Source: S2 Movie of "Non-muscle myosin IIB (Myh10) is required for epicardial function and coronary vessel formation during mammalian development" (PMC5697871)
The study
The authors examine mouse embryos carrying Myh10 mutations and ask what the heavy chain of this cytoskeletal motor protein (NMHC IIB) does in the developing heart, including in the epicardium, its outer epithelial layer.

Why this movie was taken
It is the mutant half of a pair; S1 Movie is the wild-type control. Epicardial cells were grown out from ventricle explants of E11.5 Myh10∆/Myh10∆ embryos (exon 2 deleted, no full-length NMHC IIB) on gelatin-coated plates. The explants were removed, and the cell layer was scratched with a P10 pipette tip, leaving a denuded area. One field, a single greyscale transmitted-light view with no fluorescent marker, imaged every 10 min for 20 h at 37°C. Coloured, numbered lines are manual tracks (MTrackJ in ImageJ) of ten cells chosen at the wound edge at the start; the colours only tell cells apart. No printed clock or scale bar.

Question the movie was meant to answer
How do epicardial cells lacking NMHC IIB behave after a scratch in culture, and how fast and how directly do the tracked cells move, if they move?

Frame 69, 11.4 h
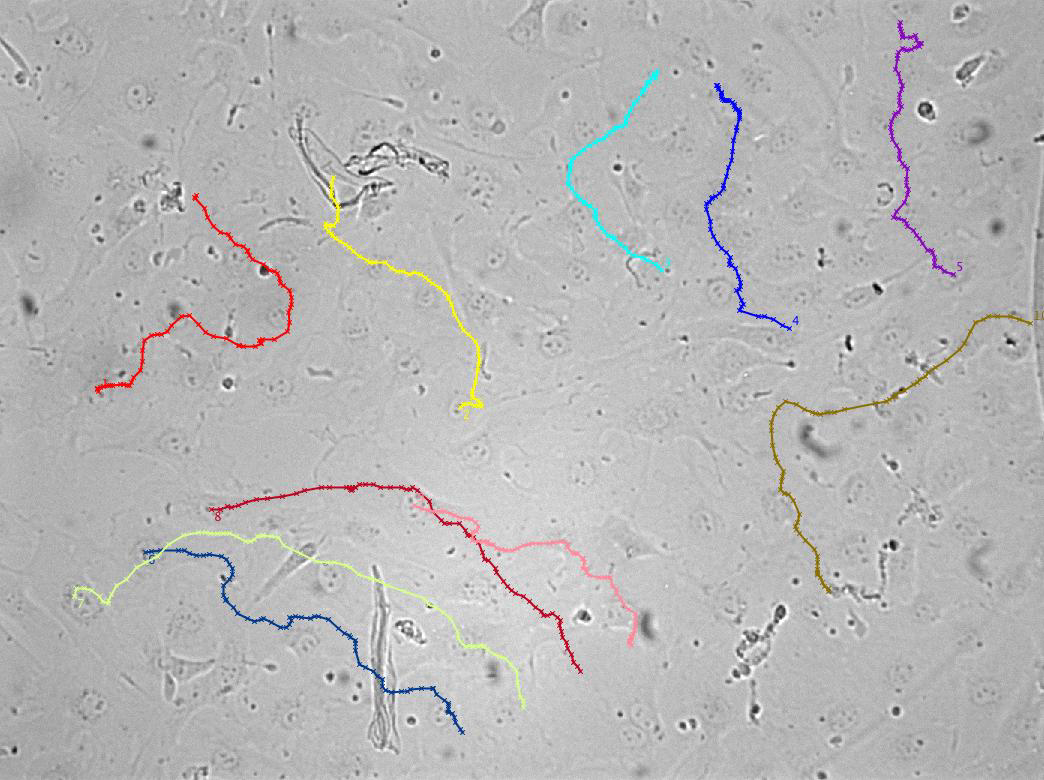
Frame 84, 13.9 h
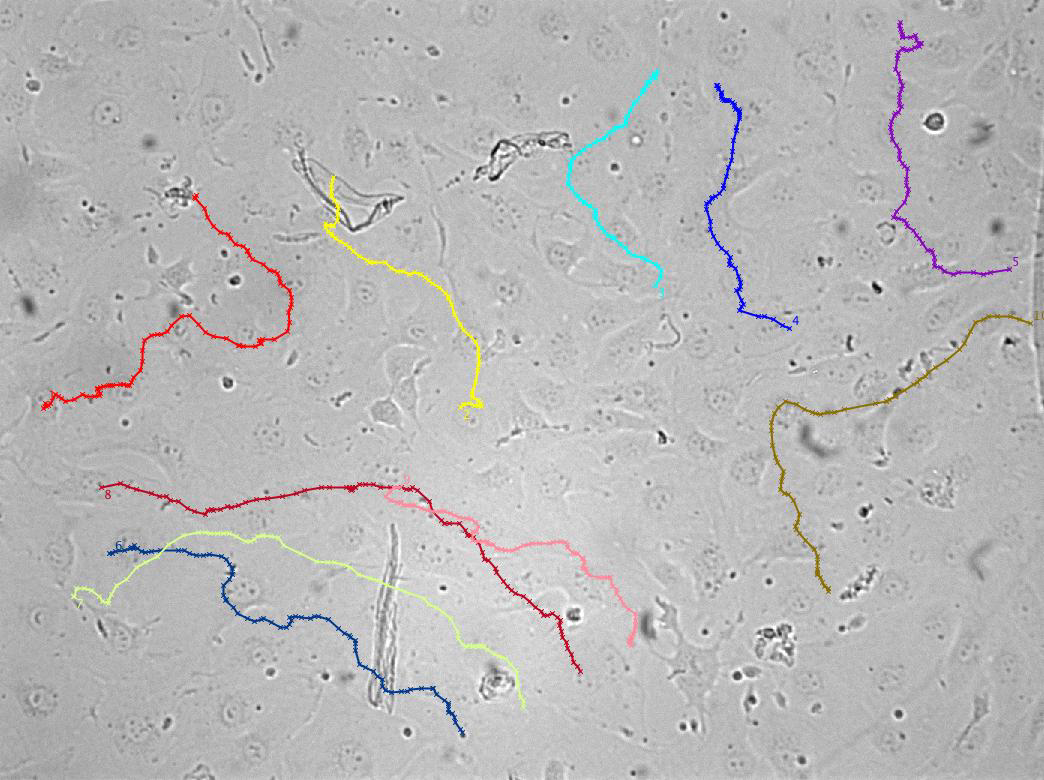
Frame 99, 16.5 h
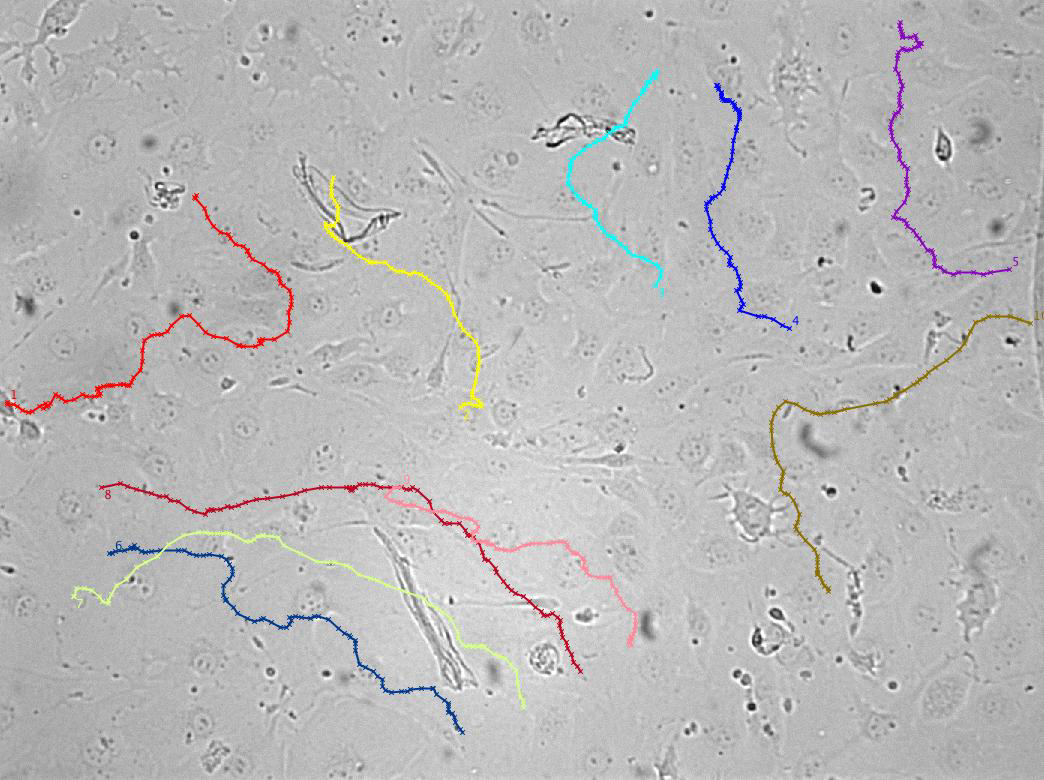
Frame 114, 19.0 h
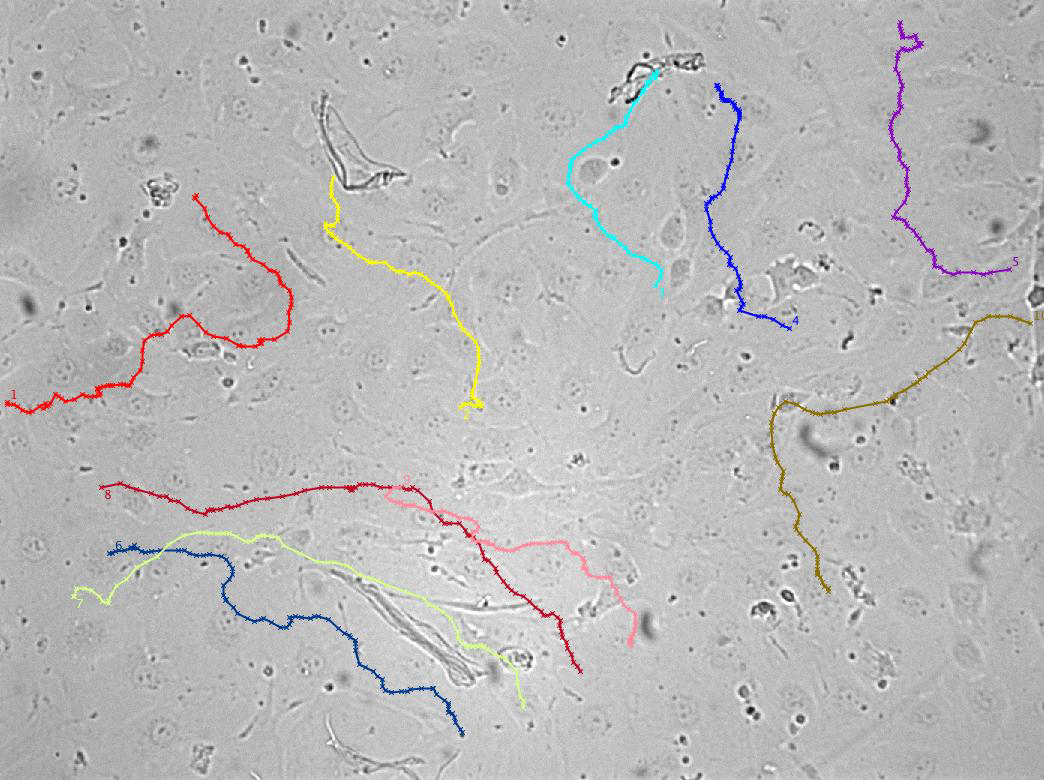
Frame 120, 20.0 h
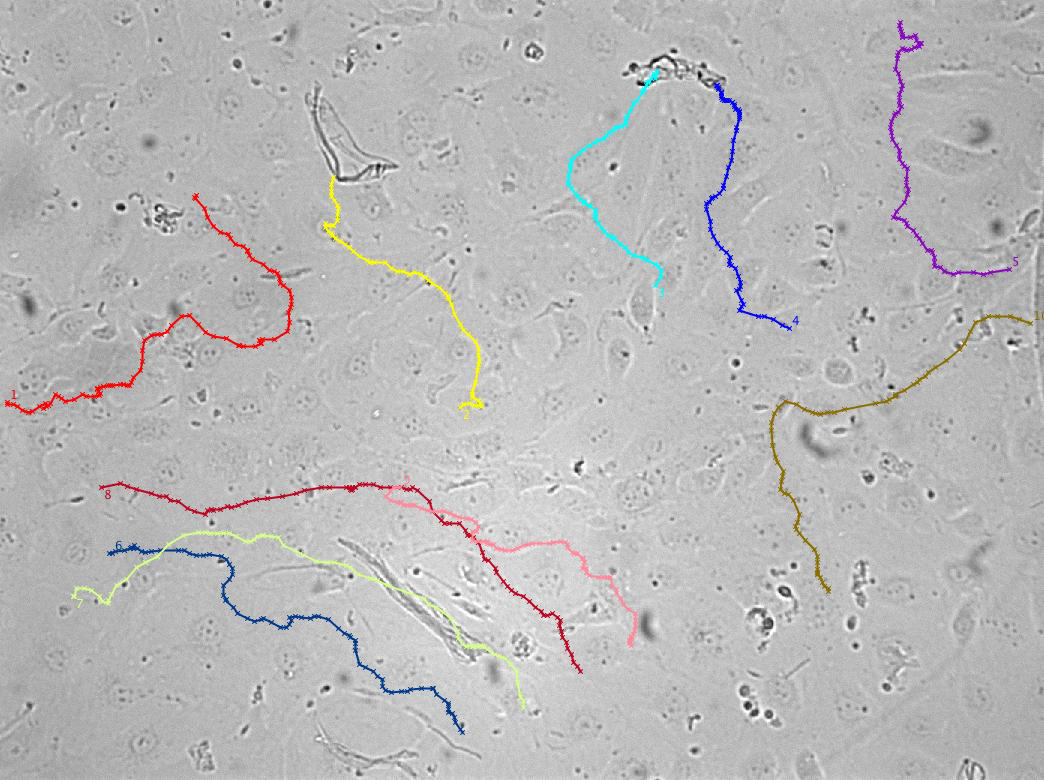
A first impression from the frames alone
Very thin, branched processes persist and rearrange across the closed epithelial layer. Frames: a slender spindle with long thin ends is visible beside cell 2's path from about 11.9 h. By 16.0-16.5 h several thin processes are present, and at 17.1-18.2 h they radiate from shared nodes, with a forked end. By 19.0-19.3 h one long curved strand remains. The notes mention only one narrow spindle. Established: inhibiting myosin II can leave cells with long, unretracted tails or dendritic shapes, and epicardial cells can become mesenchymal. Inference: this may be one or more EMT-like cells with poor tail retraction, a contaminating cell type from the ventricle, or retraction fibres and matrix strands. The lifetime of hours and repeated reshaping favour living processes.

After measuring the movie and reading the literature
Thin strands linger between spread heart-surface cells
In one healed layer of mouse heart-covering cells lacking one myosin, thin strands tens to about 160 µm long last for hours; one of five clearly leads to an ordinary, recently divided cell, the rest are probably squeezed cell tails or edges, and no effect of the mutation is shown.

What comes out against or unproven: the cause is untested, the link to myosin IIB is untested, and my test of where the strands lie did not support a border position. With hand-marked nuclei, 1 of 7 traced segments lay nearer the midline between nuclei than chance. Automatic strand counts failed their own controls, and path darkness only partly exceeds random paths.

What is seen, by eye: five strand structures in one region of one movie, 47-163 µm long by a scale I inferred. A spindle lasts about 5 h and a horizontal strand about 4 h. Strands meet at a node at frames 99-109. A curved strand is present at 114-117, breaks at 118, and only a stub remains by 120. The 'forked end' is partly a drifting particle, probably debris. So the reader's description holds in part.

What the strands are: one of five clearly leads to a living cell. A cell rounds at frame 96 and divides at 97, and one daughter sits tapered on the strand for five frames. A second is probable: a cell above the horizontal strand contracts at 111-113, strands converge on it, it rounds, and a curved strand is left. The spindle starts as a pale line after a division at 60-62, which is suggestive only. The diagonal strand has no identified cell. I infer narrow tails, thick edges or retraction fibres of ordinary epicardial cells, at 0.6. Matrix or debris could explain some strands, though they reshape within 10-20 min and mutant cultures have fewer fibronectin fibrils.

An EMT-like or foreign cell is not supported: the one linked cell behaves like its neighbours, cultures were Wt1- and ZO-1-positive, and the EMT marker Snail is reduced in mutant hearts. It is not excluded for the spindle, whose nucleus I could not find.

Control: the one control movie shows no similar network by eye, but does show a thin line, and its cells are smaller and denser and its wound is not fully closed. In U2OS cells, long extensions follow loss of IIA, not IIB; reduced IIA in mutant hearts leaves a small opening.

The paper uses this movie for speed and persistence; the passages and figures read do not mention strands. This is a modest instance of known behaviour. Mosaic membrane labels in density-matched replicate fields would settle it.

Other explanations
1. Failed tail retraction from loss of IIB as the main cause: 0.12. For: NMIIA is also reduced in mutant heart extracts; NM IIA knockout U2OS cells leave long extensions. Against: IIB knockout U2OS cells keep overall morphology; source migration normal; a thin line occurs in control. Thin-line density below y=520 was 398-608 mutant vs 99-254 control, but whole-field density did not differ (486-714 vs 523-692), null scored higher than data, recall of planted lines 0-176 of 200 px: unusable.
2. EMT-like or contaminating cell: 0.08. Against: the one clearly linked cell divides like its neighbours; cultures Wt1+, ZO-1+; Snail-positive cells are fewer in EHC mutant epicardium in sections. For: the spindle of frames 73-89 has no identified nucleus or owner. Not excluded without stains.
3. Matrix strands or debris: 0.15. For: the forked particle and V-shaped fragment look like debris; 4 of 5 strands lack a clear cell body. Against: they reshape within 10-20 min; fibronectin fibrils are reduced in mutant cultures.
4. Nanotube-like bridges: under 0.05; not testable here.
5. Track overlay artefact: excluded, the strands move.

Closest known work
Nearest opened: PMC8391736 (passages): U2OS knockouts; IIA loss gives branched cells with long trailing extensions, IIB loss leaves overall morphology. Same: myosin II isoform and cell extensions. Differs: cell type, and these are not epicardial sheets in time-lapse. Abstract only: PMC7614879 (retraction fibres as memory of interphase shape), PMC4910015 (retraction fibres in mitotic rounding), PMC4848558 (tail retraction failure in Rho-deficient macrophages), PMC5856756 (cobblestone and spindle cells in heart explants). Left as new: only that five such strands are seen in one closed IIB-null epicardial sheet, one of them with a daughter cell at its end.

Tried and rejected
Border test with hand-marked nuclei: 1 of 7 segments above chance. Ridge counts: mutant 757-1022 vs control 456-623, but hits mostly debris, nuclei and halos. Line detector: threshold meaningless; rerun gave no output; faster version failed its null and planted-line controls. Shuffled crops: about 3 of 8 mutant crops vs 0 of 8 control with long thin processes, but tracks revealed genotype and crops overlap; a check then showed a thin line in control. Row-darkness null not selective, path-darkness only marginal. view_frames gain saturated.

